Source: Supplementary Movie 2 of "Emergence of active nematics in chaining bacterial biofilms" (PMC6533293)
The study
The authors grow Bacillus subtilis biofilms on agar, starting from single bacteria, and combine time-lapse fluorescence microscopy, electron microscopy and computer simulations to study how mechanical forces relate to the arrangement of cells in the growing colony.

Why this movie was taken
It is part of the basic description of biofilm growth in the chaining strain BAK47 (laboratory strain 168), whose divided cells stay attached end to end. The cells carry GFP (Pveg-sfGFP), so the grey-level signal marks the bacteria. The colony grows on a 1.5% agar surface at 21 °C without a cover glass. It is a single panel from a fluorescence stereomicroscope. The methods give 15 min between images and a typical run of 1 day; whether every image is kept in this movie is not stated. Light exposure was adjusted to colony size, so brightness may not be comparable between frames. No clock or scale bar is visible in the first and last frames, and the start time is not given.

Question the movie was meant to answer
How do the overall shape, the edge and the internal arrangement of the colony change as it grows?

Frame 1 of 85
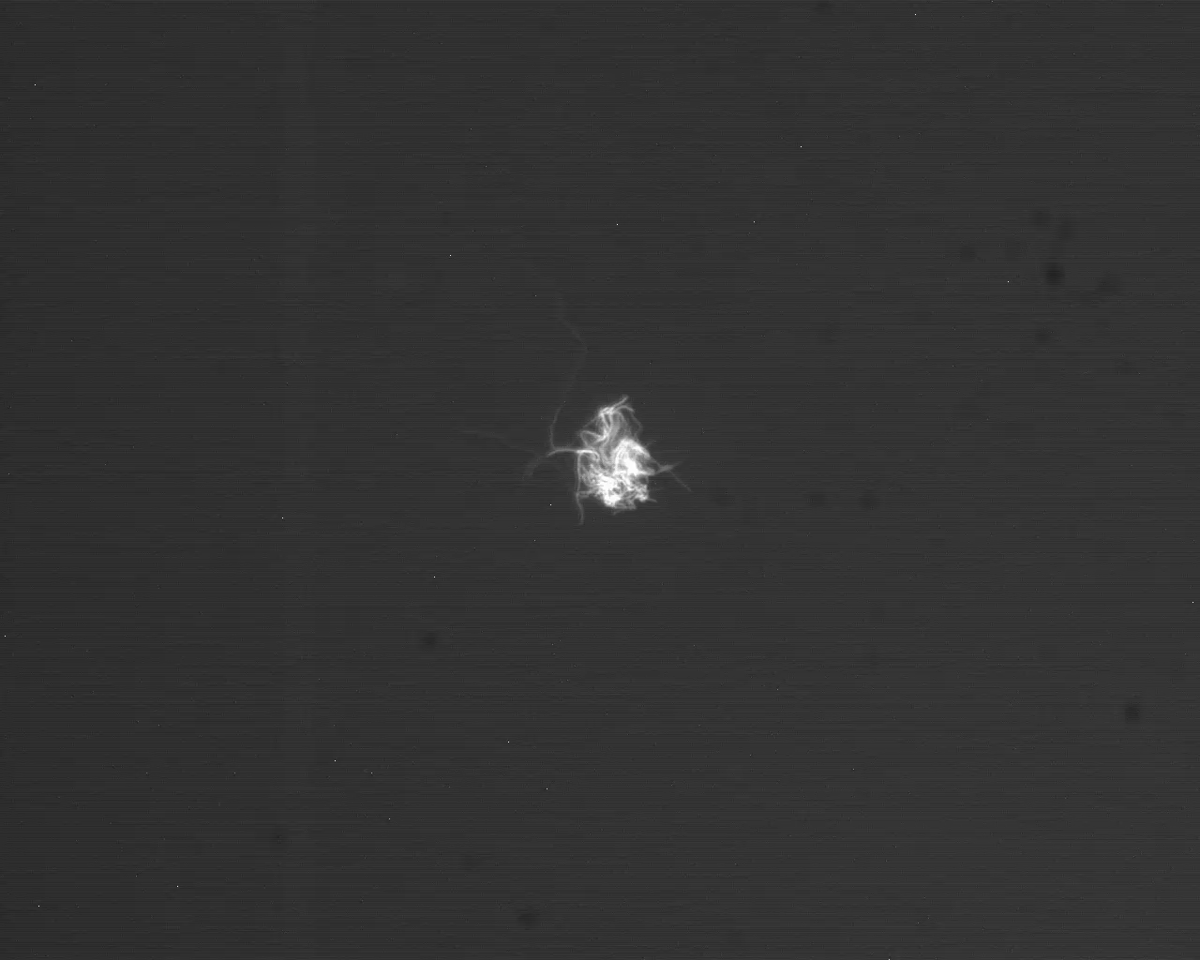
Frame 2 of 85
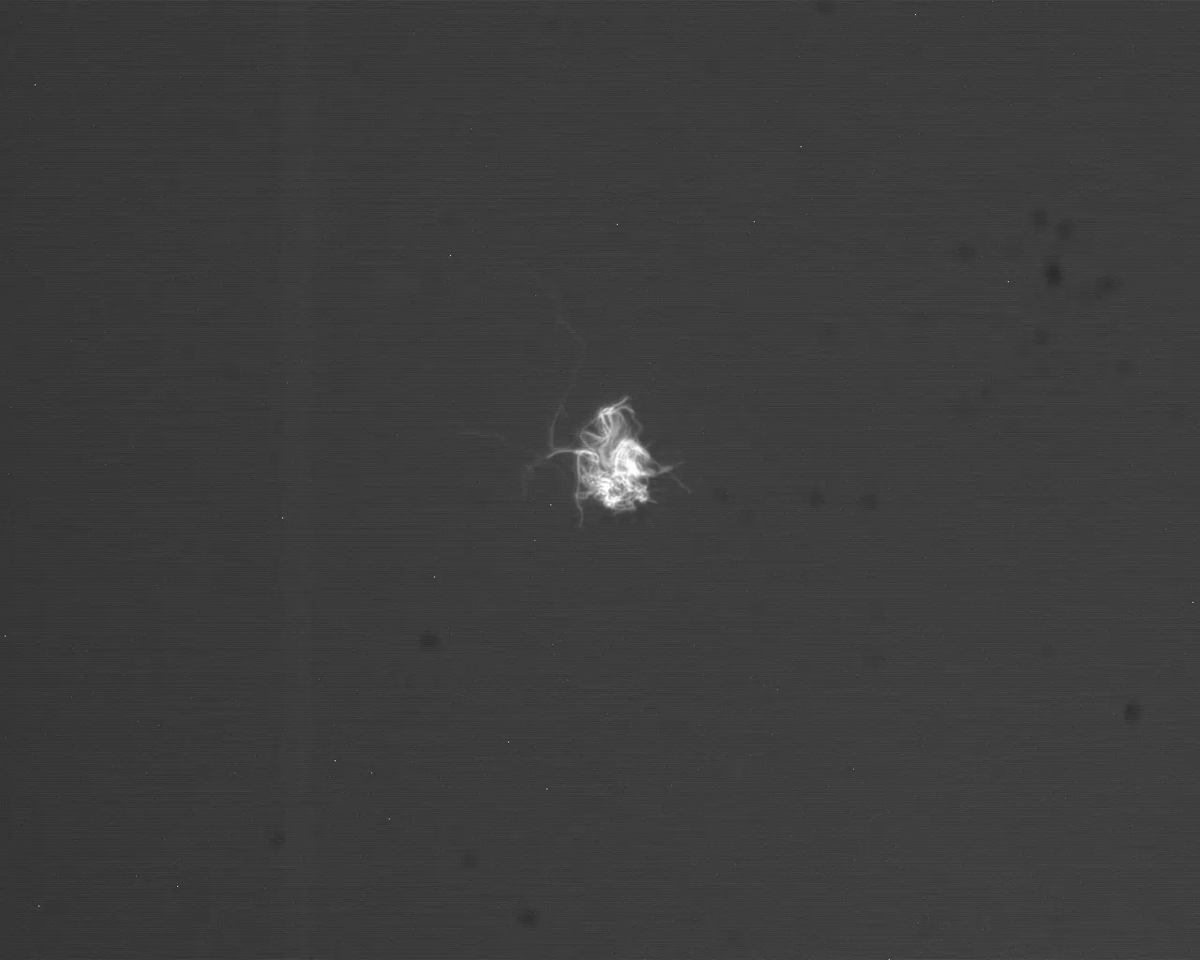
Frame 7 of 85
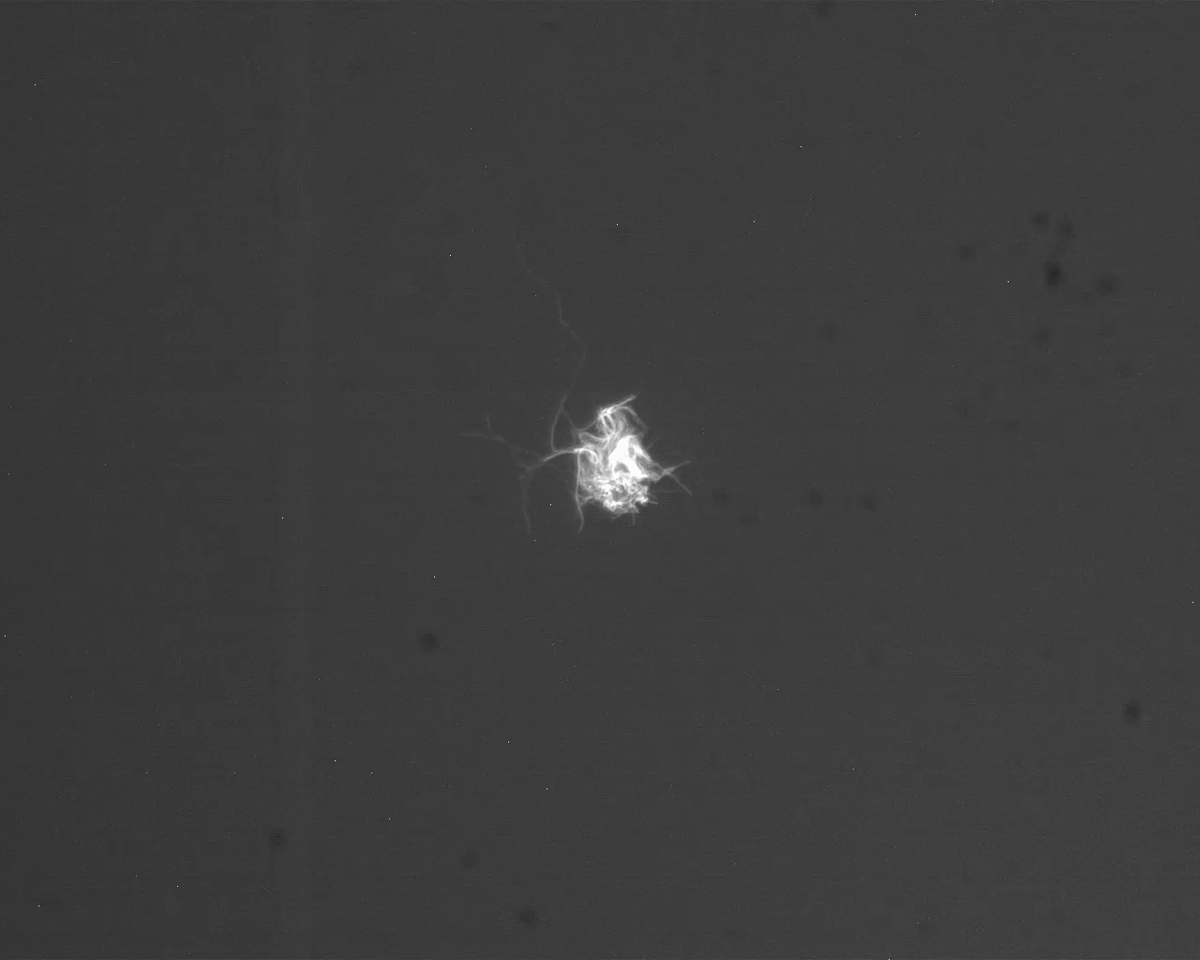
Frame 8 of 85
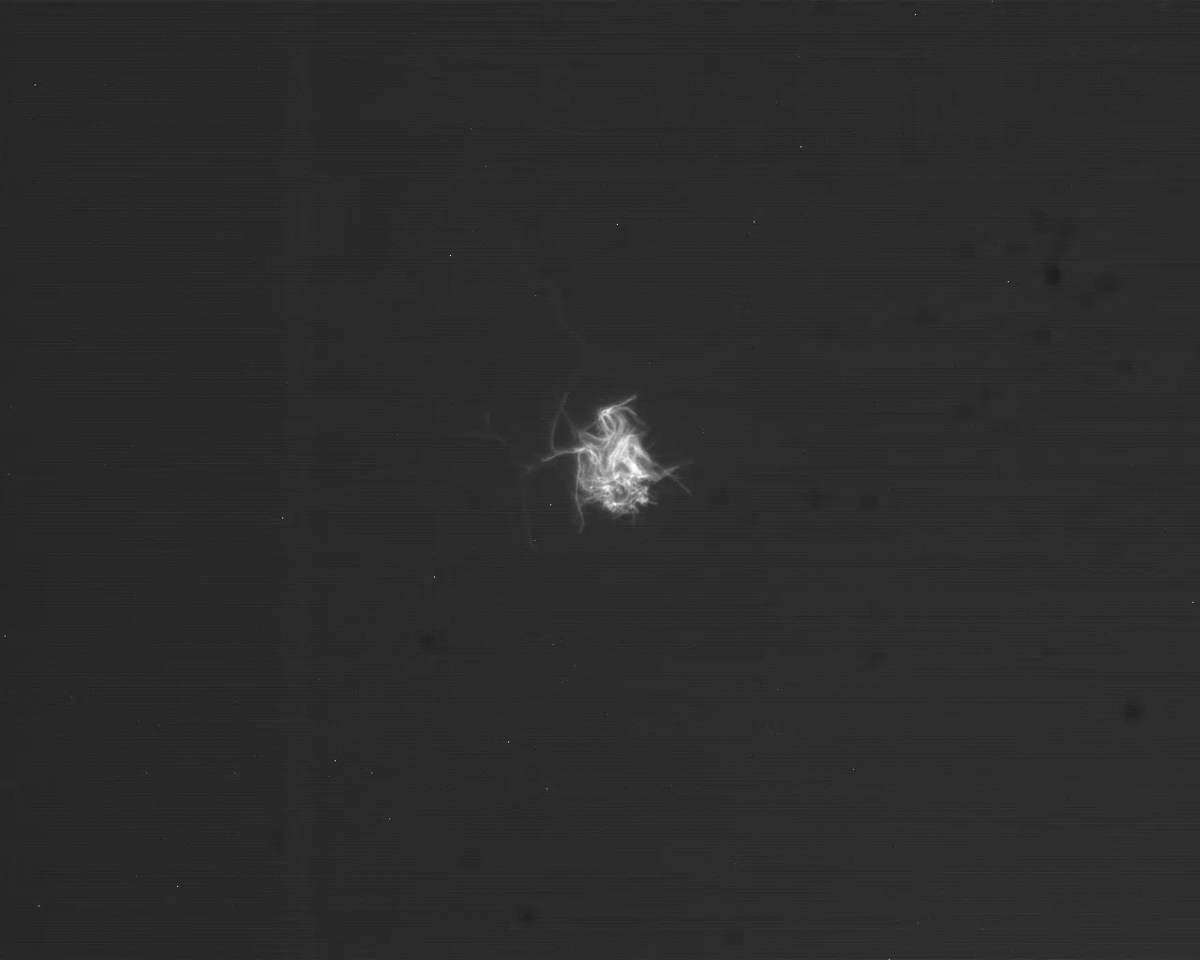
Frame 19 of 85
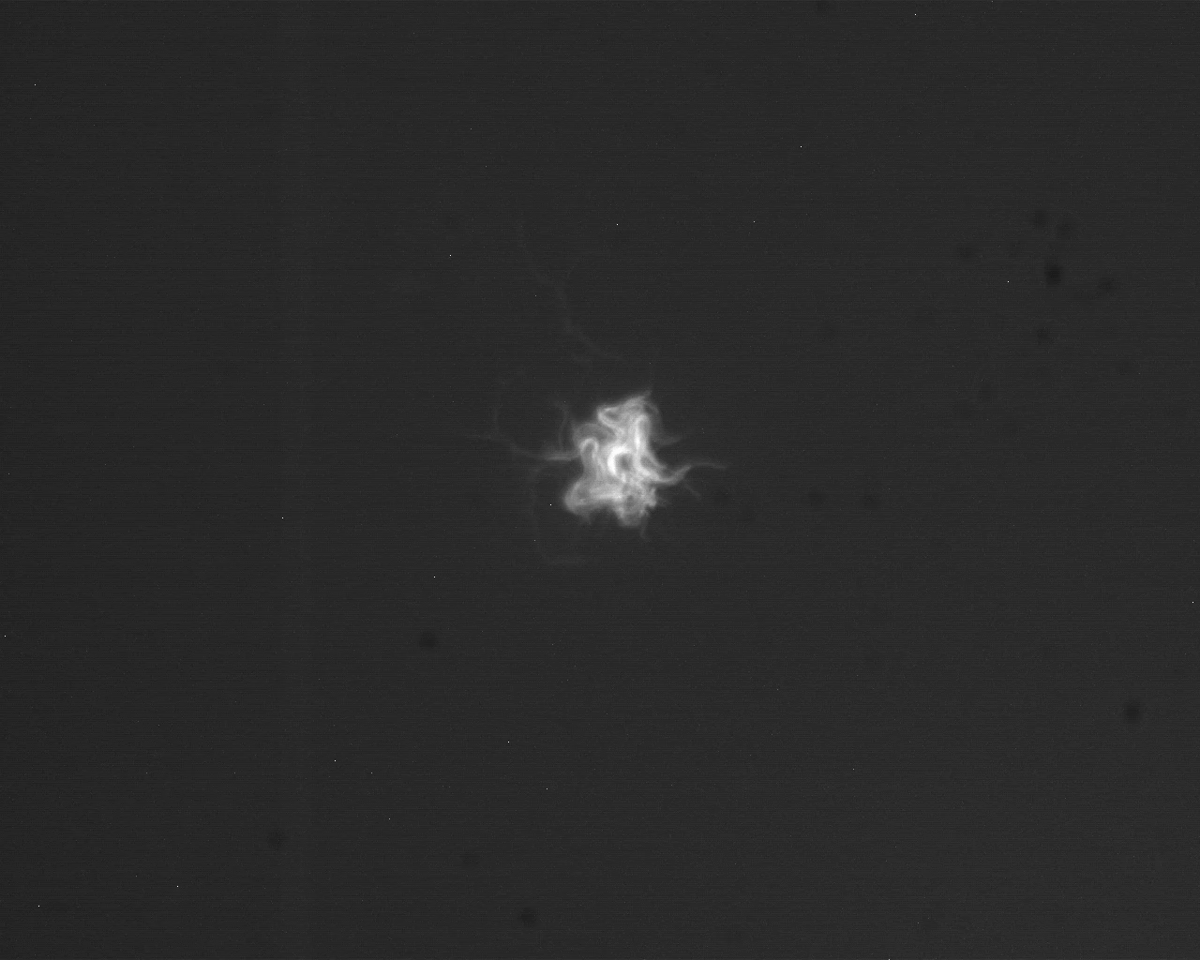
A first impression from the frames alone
Isolated strands stay thin while the colony covers about fortyfold more area. The distant strands lengthen, kink and crumple early, but from about frame 30 those above the colony stay faint and thin. A short, straight strand is still recognisable near the upper lobes in frames 60-79 until the margin reaches it. If its cells grew at the colony's rate, each strand should have become a thick folded mass of its own. Growth may be reduced or arrested outside the colony through drying, lack of a shared liquid film, death or light damage. Alternatively, extra length may have been lost as detached cells too dim to see. This would mean that colony growth depends on a collective surface environment as well as on nutrients, which should be plentiful out there. Falling exposure hides dim material, but would not easily hide a new multilayered bundle.

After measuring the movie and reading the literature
Faint outlying bacterial strands are not all stalled
Thin bacterial chains outside a growing colony look stalled partly because the camera exposure is cut as the colony brightens; two of the four that could be measured clearly gained material, though all four gained less than the colony in the stretch measured.

A chaining Bacillus subtilis colony covers 37 times more area by frame 79 while faint filaments on the bare agar stay narrow. Had those filaments stopped growing? For the one that carries the finding, no. For outliers in general the answer is less clean: of four strands measured in two colonies, two clearly gained material, two were near flat, and all four gained less than their colony in the stretch measured.

The authors cut exposure as colonies brightened, and fixed hot pixels fall about sevenfold between frames 43 and 76. Strand B, at upper right, nevertheless rises in raw signal from 12.8 to 35.4 after blank correction. As a test I injected an artificial non-growing strand with B's frame-46 brightness at a blank site and dimmed it with exposure: it faded from 22.6 to 4.2. B's ratio to the colony within single frames, free of exposure, falls only from 3.3 to 2.2, where arrest would give a roughly 30-fold fall. Normalised rates are 0.085-0.094 per frame for B and 0.102-0.111 for the colony, depending on the hot-pixel set. The paper's growth curves give about 0.10 per frame if no image was dropped.

Movie 3 is mixed. Its lower-right strand lengthens from 54 to 194 pixels and gains 5.6-fold in signal, but at 0.046 per frame against 0.057, and 0.040 against 0.071 from frame 10. Its upper strand barely gains. Strand A in Movie 2 is also flat per unit length over frames 7-28, although it branches and kinks.

A thin, constant stretch need not be idle. In Movie 1, at single-chain resolution, a window over one tail holds a constant area for 24 frames while the in-frame biofilm nearly triples; then the tail buckles and the window fills fivefold. A growing chain moves its new length out of any fixed window. Figure 2d of the paper shows just such thin chains beyond the colony, straight between knots. So the premise that a growing strand must already be a thick folded mass does not hold.

What remains untested is the cause of the lag. Export of length, engulfment at the base and truly slower growth would look alike here; cells are not resolved, viability is unmarked and signals are a few grey levels. Death of some cells, as reported at chain tips in another mutant, also remains possible. The proposed dependence on a collective surface environment is thus unsupported, and the stalled look of strand B is an exposure effect. A fixed exposure, higher magnification and a viability dye would decide the rest. Interest is low.

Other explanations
1) Modestly slower growth outside the colony: for - 4 of 4 strands lag (B -0.017 per frame relative to colony; Movie 3 lower 0.046 vs 0.057, upper 0.006 vs 0.057 over their windows; A ratio 30 to 19). Against - all measurements are of a stretch from which length can leave, Movie 3 bases are being engulfed, and thin signals suffer compression. About 25%.
2) Complete arrest or death of outlying strands generally (drying, light): for - A and Movie 3 upper are near flat. Against - excluded for B by the injection control and for Movie 3 lower by lengthening; A branches and kinks and the Movie 3 upper tip advances from y=290 to 268 over f1-13. About 3% as a general rule; for some cells or for A alone it cannot be excluded.
3) Scattered colony light or chains entering the stretch mimicking B's growth: for - glow is strong late. Against - local background subtracted, mean blank traces 1.0-3.6 with no late rise. About 5%.
Remainder: other.

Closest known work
Nearest: PMC6533293 (source; passages and Figs 1-5 opened): thin chains outside the colony keep growing and buckle (Fig. 2d). What is left as new is only an unproven lag of strands behind the colony.
PMC5660684 (passages read): B. subtilis Y-shaped chain arms extend mainly from tip cells, and tip-cell death in an ltaS mutant limits extension. Same: chain arms on agar; differs: 37 C, early stage, other strain.
PMC4403855 (passages read): bundles of chains at the edge fold into loops and push outward. Differs: part of the colony, not isolated strands.

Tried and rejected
Agar background as exposure proxy: dust-speck contrast roughly constant to about f60, but background falls without a colony change at f43-44.
Fixed straight-line profiles: noisy before f43; gave B rising faster than the colony (0.143 vs 0.104), driven by a near-zero f46 value, so not used.
Whole-box strand mass in Movie 2: null boxes as large as strand boxes early; later ratio falls 7,437 (f36) to 251 (f76), against my reading but confounded by engulfment.
My first statement that the Movie 3 lower strand 'kept pace' rested on endpoints f1 and f31; fits show it lags, more so from f10 (0.040 vs 0.071), and it is withdrawn.
Tip finder on Movie 3 upper: fails from f28 and loses signal at f16-19.

